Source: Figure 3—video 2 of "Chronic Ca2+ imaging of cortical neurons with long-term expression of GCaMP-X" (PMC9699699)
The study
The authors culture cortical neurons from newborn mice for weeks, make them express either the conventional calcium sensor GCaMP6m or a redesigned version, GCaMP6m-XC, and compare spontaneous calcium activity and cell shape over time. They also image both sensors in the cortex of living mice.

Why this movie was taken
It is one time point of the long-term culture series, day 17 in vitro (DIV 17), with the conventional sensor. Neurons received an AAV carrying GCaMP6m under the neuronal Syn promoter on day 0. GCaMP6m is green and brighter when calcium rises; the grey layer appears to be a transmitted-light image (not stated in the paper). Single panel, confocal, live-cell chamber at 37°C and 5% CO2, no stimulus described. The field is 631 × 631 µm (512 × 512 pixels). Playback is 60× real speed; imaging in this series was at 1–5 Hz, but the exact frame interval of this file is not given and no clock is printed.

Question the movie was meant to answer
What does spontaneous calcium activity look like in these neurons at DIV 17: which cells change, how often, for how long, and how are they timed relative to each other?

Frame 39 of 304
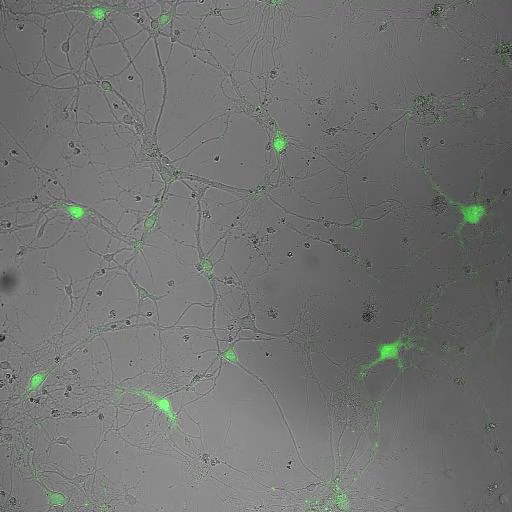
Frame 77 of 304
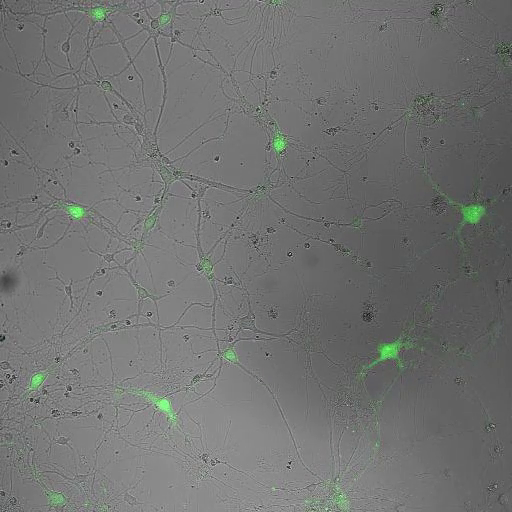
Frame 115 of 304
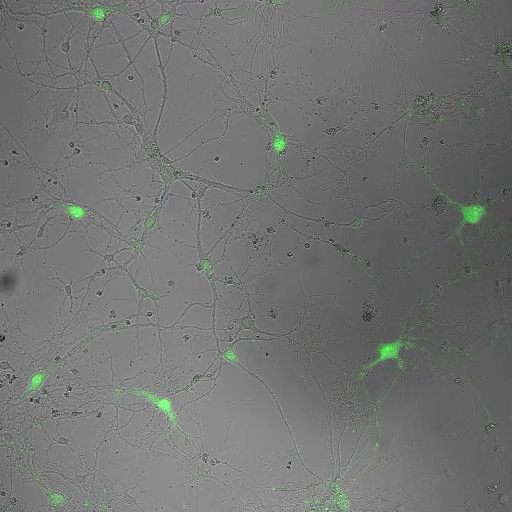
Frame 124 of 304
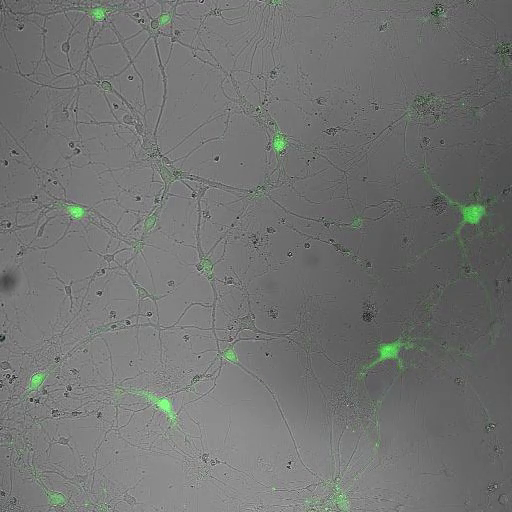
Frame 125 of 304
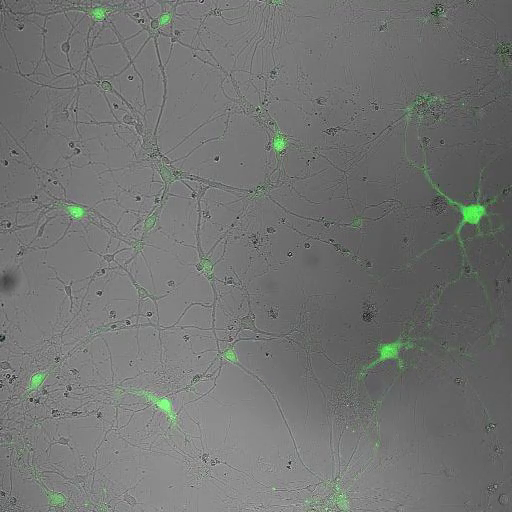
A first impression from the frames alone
Small events may come from two alternating subnetworks that join only in the full burst. The events near 28 and 168-171 share the lower-central cell, the lower-right soma and the bottom clump. The events at 123-126 and 176-178 instead involve the upper-left neurons, with the right-edge neuron in the first. The looped-neurite cell responds in the first two events, and the uppermost tract cell joins at 168-171, so the division is not purely by position. Both groups fire in the full burst after the central tract starts. Inference: two weakly coupled assemblies may each ignite alone, with central-tract cells, possibly together with the looped-neurite cell, linking them. This goes beyond a single trigger group. Only four small events were seen, and the rises near 28 were faint in several members.

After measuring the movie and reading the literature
Small culture bursts favour different, but overlapping, cells
Between two large network bursts, small calcium events recruit mainly a lower or mainly an upper set of neurons, but 5 of the 15 responding neurons take part in both kinds and the upper neurons join one "lower" event after one to two frames, so strictly separate subnetworks are ruled out while loosely coupled ones are neither shown nor excluded.

Most neurons are fading when the movie opens, apparently after an unseen burst (inference), and a field-wide burst peaks near frame 202. I scored fresh rises of 18 neurons in five windows between, against empty areas and quiet periods.

What cannot be decided comes first. There are four or five small events in one field, the groups were chosen from those same events, and separating two loosely coupled assemblies from one unevenly recruited network needs hours of recording and silencing of cells. Neither is available.

What is seen: the first reader's contrast is real in outline. Ten of 15 responding neurons keep to one kind of event. Near 28 and at 167-170 the lower-central cell, lower-right soma and bottom clump rise; at 122-126 and 173-177 the upper-left pair and right-edge neuron rise, the latter weakly the second time. Overlap is below a margin-preserving null (5 crossing cells against 7.4, p 0.011), and the split beats chance if named in advance (p 0.006-0.023), though not at stricter thresholds (p 0.20-0.24) and only marginally or not at all if any pairing is allowed.

What does not survive is separate groups that join only in the full burst. Five of 15 cells cross. The upper-left cells step up at 169, about one frame after the lower cells, by more than any quiet step, so the 176 event may be the second stage of the 168 event (inference). An unlisted event at 72 contains only three small cells. The lower-central cell rises modestly before the upper cells at 123. The burst first shows in (167,173), (203,265) and (247,323), not the tract alone.

I had favoured a small shared core that starts events. Added tests do not support it: one cell joining 4 of 5 windows is expected by chance (P 0.57), it is first in only 2 of 5, eighth of 18 in the burst, and participation does not significantly follow burst rank (p 0.15). I therefore keep only uneven, overlapping recruitment in one coupled network (about 50%), with two weakly coupled overlapping assemblies close behind (about 40%). Cause and triggering are untested.

Partial or single-cell events occur in 2 of 2 other movies, alternating groups in 0 of 2. The paper's DIV 17 material gives one trace and summary indices, with no cell membership. Recurring subsets of bursts are known, nearest in PMC4154651. What remains is a modest single-neuron example in one sparse culture.

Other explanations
1. Two weakly coupled, overlapping assemblies (the first reader's idea, softened): about 40%. For: 10 of 15 cells keep to one side; clump, lower-right soma at 28 and 168 only (the soma borderline 4.0 at 125); right-edge soma at 125 and 174 only; T2 likewise at 174 (4.3) and just below threshold at 125 (3.8); overlap below the null; split cleaner than null when named in advance, p 0.006-0.023 at z>4 to 5. Against: that split came from these same events; allowing any pairing gives p 0.02-0.15, and stricter thresholds (z>8 level, z>5.5 rise) give p 0.20-0.24 named and 1.0 any-pairing. Crossing at 169 and the 72 event fit poorly with groups igniting alone. This grades into the main account; strict independence is excluded by the crossings.

2. Chance coincidence of independent cells: under 5%. Up to 11 ROIs exceed z 4 within 5 frames; quiet rate 0.2%.

3. Display or codec artefact: under 2% for strong members; empty areas show no such events, rises follow cell outlines, luma and chroma agree. Members at z 4-5 near 28 and 174 are less secure.

4. Unlabelled or out-of-field neurons drive each set: untestable, compatible with both.

5. GCaMP toxicity fragments the network: partial events also occur in the XC movie, but no DIV 17 XC movie is available, so untested.

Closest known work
Nearest, opened: PMC4154651: calcium imaging of clustered rat cortical cultures; each burst usually engages a subset of clusters, and recurring sets form communities. Same: recurring partial sets in one field. Left as new: only that it is seen with single neurons in a sparse unpatterned mouse culture, in one field.
PMC4841573 (opened): engineered modules with confined or conditionally spreading bursts; notes aborted bursts in uniform cultures that always use the same subpopulation. Differs: electrodes; here the partial set changes between events.
PMC6554329 (opened): alternating burst initiation zones; there bursts typically recruit the whole network.
PMC3704672 (opened): burst leaders with two propagation patterns; a consistent leader is not shown here.
PMC6783273 (passages opened): isolated neurons bridging weakly connected subnetworks in a model.
PMC4175468 (search abstract only): two confined, connected subpopulations.

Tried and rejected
S359 as trigger or leader: rejected as unproven (first in 2 of 5 windows, eighth of 18 in the burst). S359 also rises alone at 114 (z 5.6) with no event following until 123. A shared core beyond chance: not supported (P 0.57). Participation against burst rank: not significant (p 0.15). Green-excess traces: quantised chroma froze several neurite ROIs, so luma was used. Level scores at 174-178 made lower cells look active; rise scores showed decay, so this was not counted as mixing. Spacing 45, 51, 45 frames between events at 27, 72, 123, 168: too few to call a rhythm. Frame interval unknown, so no seconds. Video 1 level maps are dominated by decay from the preceding burst; only rising ROIs were counted.

